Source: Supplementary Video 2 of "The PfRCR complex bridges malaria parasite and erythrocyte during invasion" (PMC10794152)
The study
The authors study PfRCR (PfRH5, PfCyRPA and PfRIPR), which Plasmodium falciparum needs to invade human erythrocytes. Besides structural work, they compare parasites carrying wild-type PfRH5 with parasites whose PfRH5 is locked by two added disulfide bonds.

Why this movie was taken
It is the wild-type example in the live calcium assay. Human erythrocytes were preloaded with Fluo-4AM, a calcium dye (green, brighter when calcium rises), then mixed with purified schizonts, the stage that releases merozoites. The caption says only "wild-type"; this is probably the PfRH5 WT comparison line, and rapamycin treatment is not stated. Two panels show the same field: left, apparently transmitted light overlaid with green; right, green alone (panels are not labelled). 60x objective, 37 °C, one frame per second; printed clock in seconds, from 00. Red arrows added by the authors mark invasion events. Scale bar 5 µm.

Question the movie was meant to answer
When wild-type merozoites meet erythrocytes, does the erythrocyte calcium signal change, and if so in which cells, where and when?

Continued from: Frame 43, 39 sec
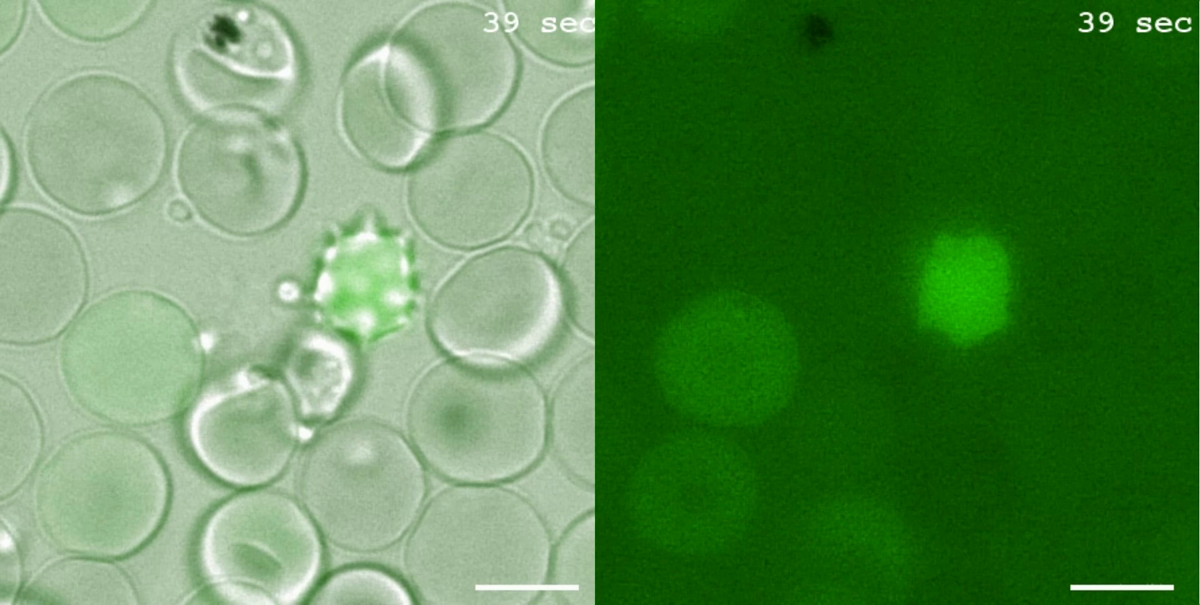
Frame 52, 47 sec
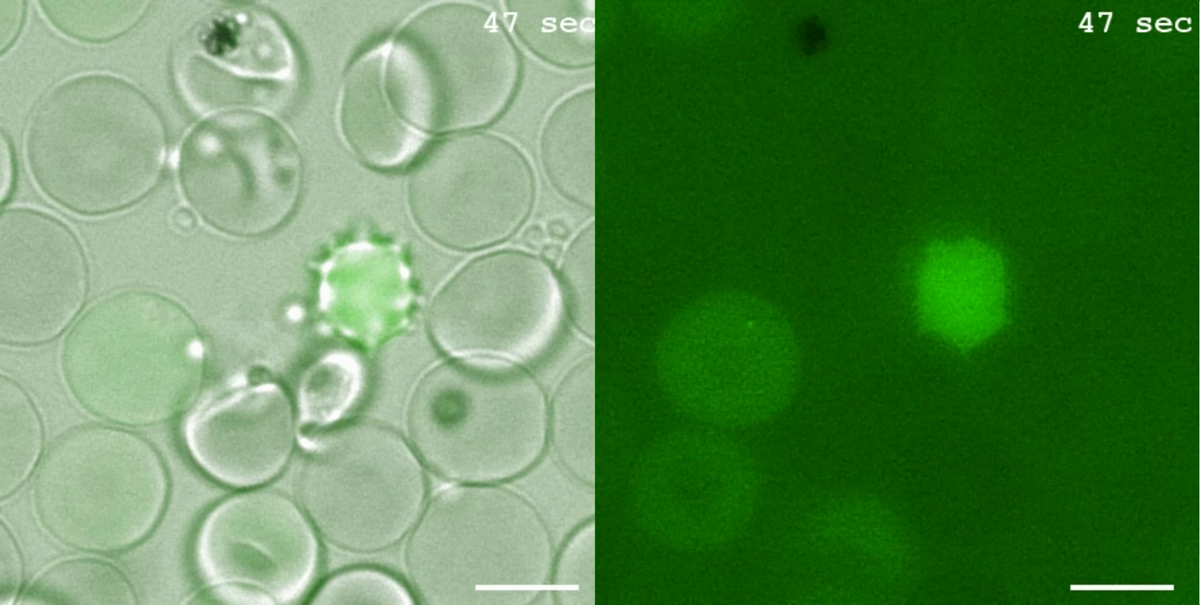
The attacked erythrocyte above is strongly deformed and still makes no calcium response. Its membrane is drawn into radiating creases around the merozoite at 40-42 s, relaxes by about 45 s and creases again at 47 s, ten seconds after the first notch and beyond the delay of the three responders. This fits an attack that stops short of the PfRH5-basigin step, although a cell with too little dye would look the same.

The first responder has settled into a compact spiky state: its Fluo-4 outline barely narrows after 39 s, while its interior becomes more uniform and its spicules remain. The cell stays bright, so calcium is still raised eight seconds on and the membrane still retains dye. Shrinkage may have paused because much of the available salt and water has left, or because spicule growth caused the narrowing. The body outside it jiggles nearby without entering.

The second body at the third erythrocyte moves from rim to just inside the outline by about 45 s, but remains strongly refractile and causes no dent or clear further cell-wide Fluo-4 rise, so it probably overlies the membrane. A faint, intermittent Fluo-4 speck lies about 2 µm away, where the first merozoite disappeared.

The cup-shaped erythrocyte reaches background by about 41 s and stays there, completing its recovery.

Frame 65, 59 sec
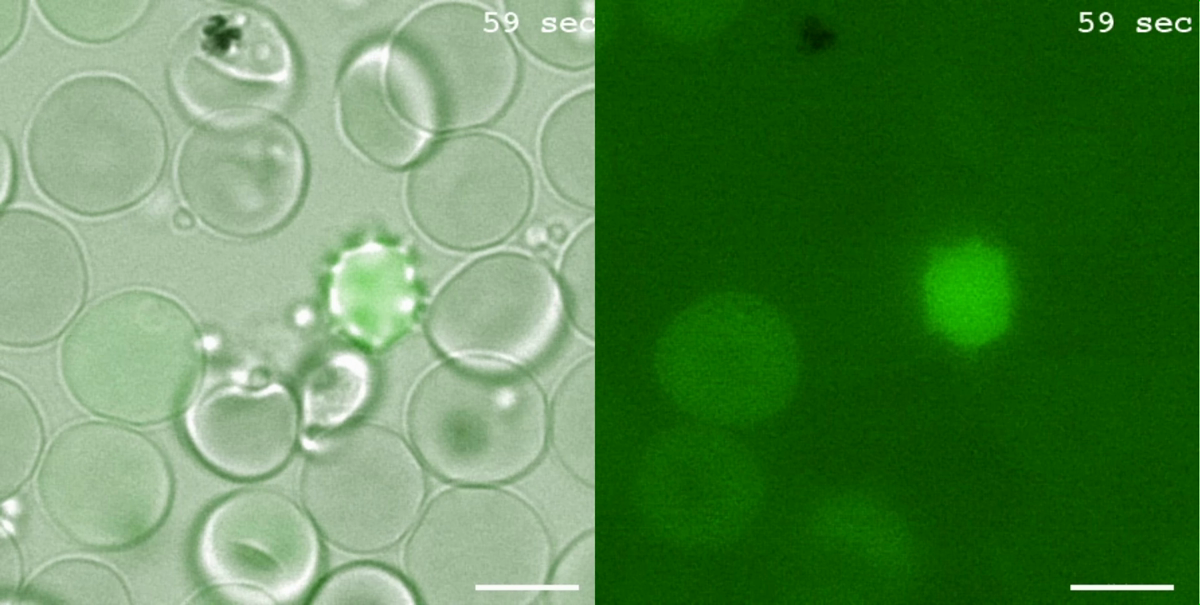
The attack has largely stalled, leaving one strong calcium response and no new one. The first responder holds high Fluo-4 and its spicules for nearly 50 seconds after its calcium rose, so entry and pumping are probably near balance at a high level. It shifts slightly by 59 s without further shrinkage. The third erythrocyte stays smooth more than 35 seconds after its weaker rise, and its intermittent speck, last clear at about 54 s, is no longer evident. Echinocytosis here may therefore need a larger calcium load, or simply more time.

The creased erythrocyte above smooths out by about 50 s with a refractile body still at the attacked rim and Fluo-4 at background, so that attack has probably aborted. Another body passes over its centre without denting it, as a loosely drifting particle would.

The second body at the third erythrocyte moves back out to the rim, supporting that it lay over the membrane and had not entered. The body beside the first responder alternates between clear and refractile as it changes depth, so that appearance cannot identify it.

The cup-shaped erythrocyte's rim becomes cleft again beside a small body by 55-59 s, yet calcium stays at background: renewed deformation or tilting.

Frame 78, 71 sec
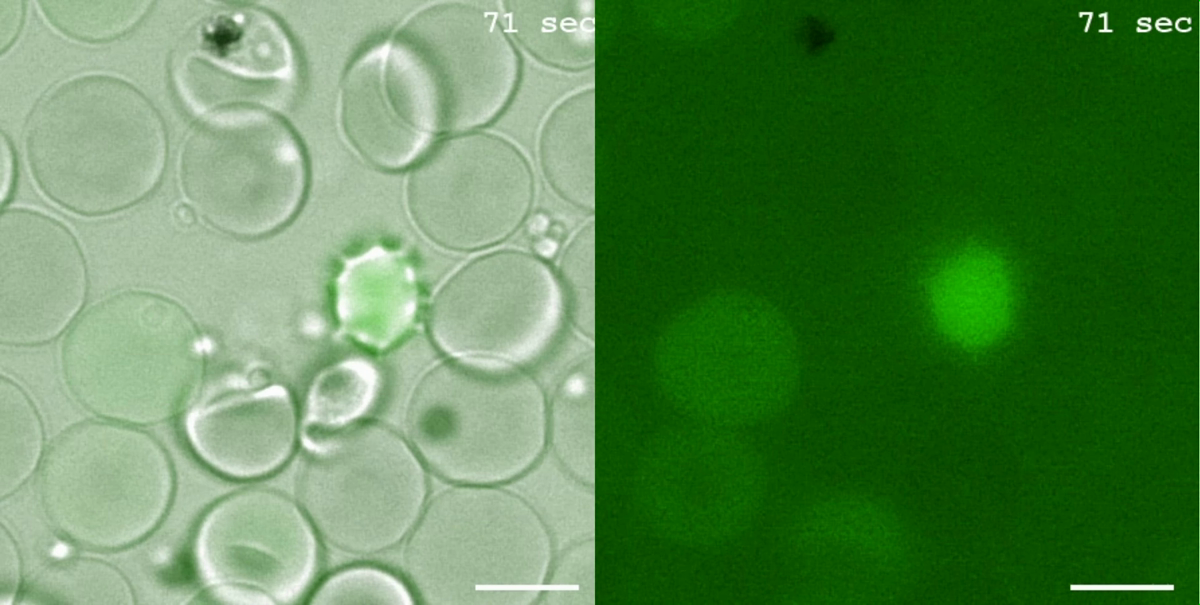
The responses have reached a lasting split, and no new calcium signal starts in these twelve seconds. The first responder stays bright in Fluo-4 and spiky a full minute after its rise, with no clear further shrinkage. Its membrane therefore still holds dye, and calcium probably keeps leaking in about as fast as it is pumped out.

The cup-shaped erythrocyte's cleft opens into a flatter, slanted lip by 63-71 s while its calcium stays at background. The earlier cleft was thus temporary, probably from tilting or weak contact with the small bodies still clustered there, and not a new productive attack.

The third erythrocyte remains smooth and only modestly bright, so more time alone has not yet produced spicules. A faint ring about 1.3 µm across now shows inside its outline, near where the first merozoite disappeared. It could be that parasite after entry, but an overlying body is not excluded.

Free bodies cross other erythrocytes without denting them or raising calcium. The upper parasitised cell keeps its compact hemozoin, so no second egress renews the attack.

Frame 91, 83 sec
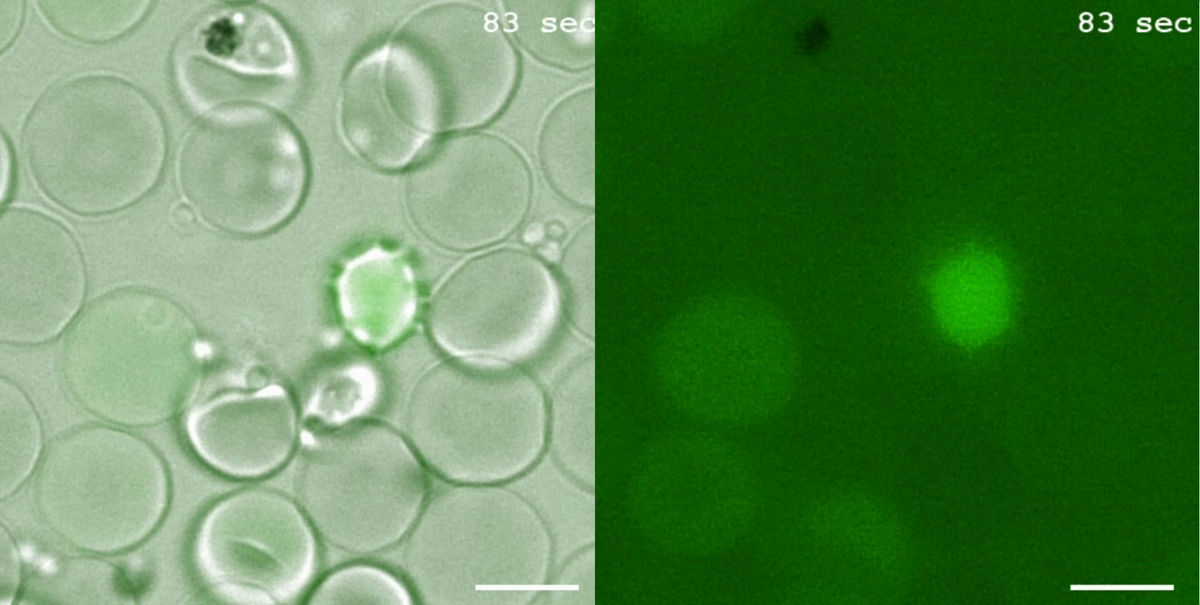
No new calcium response begins in these twelve seconds. The first responder stays bright in Fluo-4 and keeps nearly the same size and its spicules more than 70 seconds after its rise. Its calcium balance has therefore not recovered as the cup-shaped erythrocyte's did. Probably its membrane still leaks calcium, or its pump, which needs ATP, can no longer keep up. The cup-shaped erythrocyte holds its flattened lip at background Fluo-4, with small bodies still against it.

The third erythrocyte remains smooth a minute after its rise, which favours calcium load over time alone as the trigger for spicules. Its Fluo-4 has sunk to about 20% above its level before attack and fades at least as fast as its unattacked neighbours, so slow calcium pumping may add to bleaching. Its faint ring keeps its place inside the outline while loose bodies drift elsewhere, and it surrounds the spot where the Fluo-4 speck last showed. That fits an internalised parasite better than a free body overhead, though a firmly attached one would look similar.

Small bodies keep crossing the upper erythrocytes, and a blurred dark one drifts off another, all without new dents or Fluo-4 rises, so passive encounters still provoke nothing.

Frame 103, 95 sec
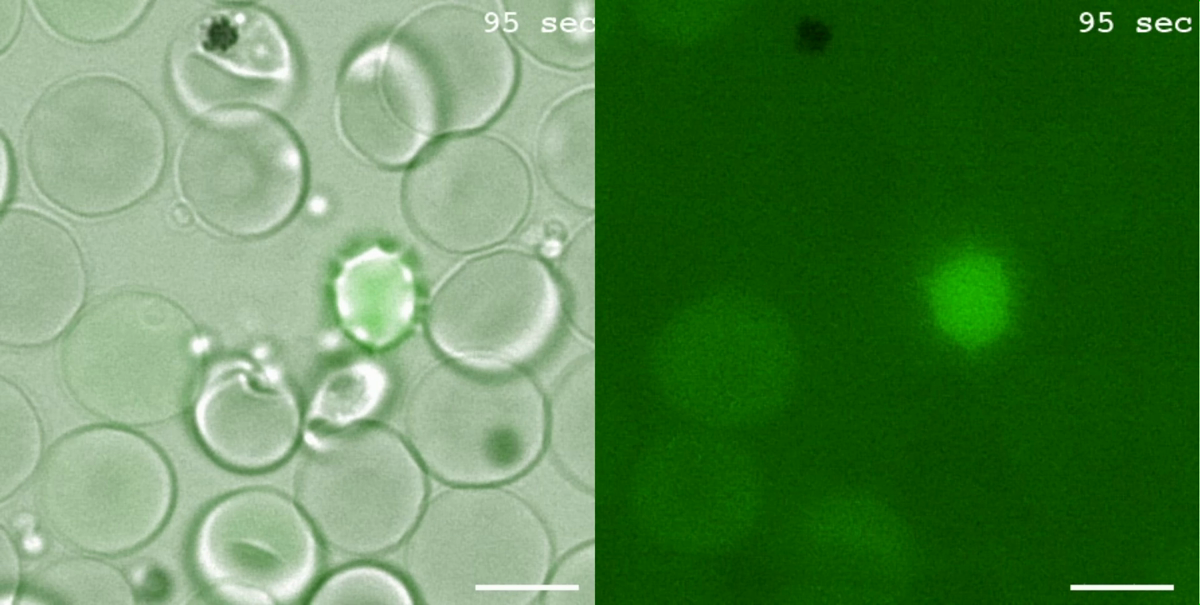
The cup-shaped erythrocyte deforms again. Its flattened lip, still carrying a small body at 87 s, is folded into a sharp, curled notch by 89 s, and the notch persists to 95 s with refractile bodies lodged in and beside it. The quick onset fits a merozoite pulling on the membrane, although the cell flipping or tilting could also bring a fold into view. Fluo-4 stays at background. Deformation again occurs without calcium, but only six to eight seconds have passed, about the delay before this cell's first response, so a late rise remains possible.

The first responder stays bright and spiky with no clear change in size, so it shows no recovery nearly 85 seconds after its rise. The third erythrocyte remains smooth with its faint ring still in place, but its Fluo-4 falls almost to its level before attack. Unattacked neighbours have dimmed by 12-35% since the start, so bleaching or focus explains part of this; measured against them, some of its rise remains, and its recovery is probably partial. A free body hovers near the first responder from 87 s, and a blurred dark one drifts across an erythrocyte beside the remnant; neither provokes a dent or calcium rise.

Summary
After the central schizont released its merozoites (0-3 s), three neighbouring erythrocytes were attacked and responded. In each, membrane deformation came first and a cell-wide Fluo-4 rise followed within one or two frames: by 9-10 s in the first responder, at 11 s in the cup-shaped cell and at 20 s in the third, about seven seconds after contact. In other work the calcium flux is tied to PfRH5 binding basigin and coincides with membrane recoil before entry (PMC8206130, PMC10569788); the order here fits, though no molecule is seen. A fourth erythrocyte, above them, was notched and creased by a merozoite at 37-47 s without a calcium rise.

The outcomes diverged. The first responder stayed bright to 95 s, grew spicules from about 24 s and shrank from 7.0 to 5.3 µm across by 39-40 s; its extra brightening then is probably dye concentration. The cup-shaped cell dimmed from 24 s to background by about 41 s, probably by pumping calcium out, and folded again at 89-95 s without a new rise. The third stayed smooth and sank almost to its starting level by 95 s, while bystanders dimmed 12-35%, so its recovery is probably partial. Entry was probable only in the third cell, where a faint ring later surrounded the place of its last Fluo-4 speck.

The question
Yes: erythrocyte calcium rises, in the three cells marked by the authors, after contact and deformation. Unattacked cells show no rise, and the creased fourth cell shows that deformation is not sufficient, unless that dim cell lacked dye. The rise fills the whole cell; foci appear at merozoite contacts at 10 s (first responder), 19 s (cup-shaped) and 20 and 26-33 s (third). The best evidence is 8-10, 11-12 and 19-20 s, with 14 s showing the third cell indented before its rise.

The movie answers which cells and when clearly, and where only partly: focus and cell-wide rise cannot be ordered reliably at one frame per second. PfRH5's role needs comparison; in the study's locked-PfRH5 movie, contact foci and cell-wide rises also appear, so neither seems to require PfRH5 to open.

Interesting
First, the three responses differ in strength and duration. Several merozoites engaging one cell might overload its pump. I am confident of the difference, not the cause, since dye loading also varies. Ratiometric calcium imaging with counted, labelled merozoites would test it.

Second, only the strongest responder became an echinocyte, starting about 14 s after its rise, suggesting a calcium threshold for spicules. Confidence is low, with one such cell, and other work found Gardos-channel block does not prevent echinocytosis and implicates membrane remodelling (PMC8206130). Graded ionophore and calcium-free medium, with cell volume measured, would separate calcium load, water loss and membrane effects.

Third, the third cell's focus reappeared at 26-33 s, after its cell-wide rise and as the merozoite seemed to enter, and flickered until about 54 s. Dye may have reached a calcium-rich parasite compartment, as proposed for the rhoptry neck (PMC8206130), or calcium may still have been leaking at the junction. The focus is clear; its exact location is uncertain. Fast three-dimensional imaging with labelled rhoptries, plus a calcium-insensitive dye in the erythrocyte, would distinguish dye transfer from calcium entry.

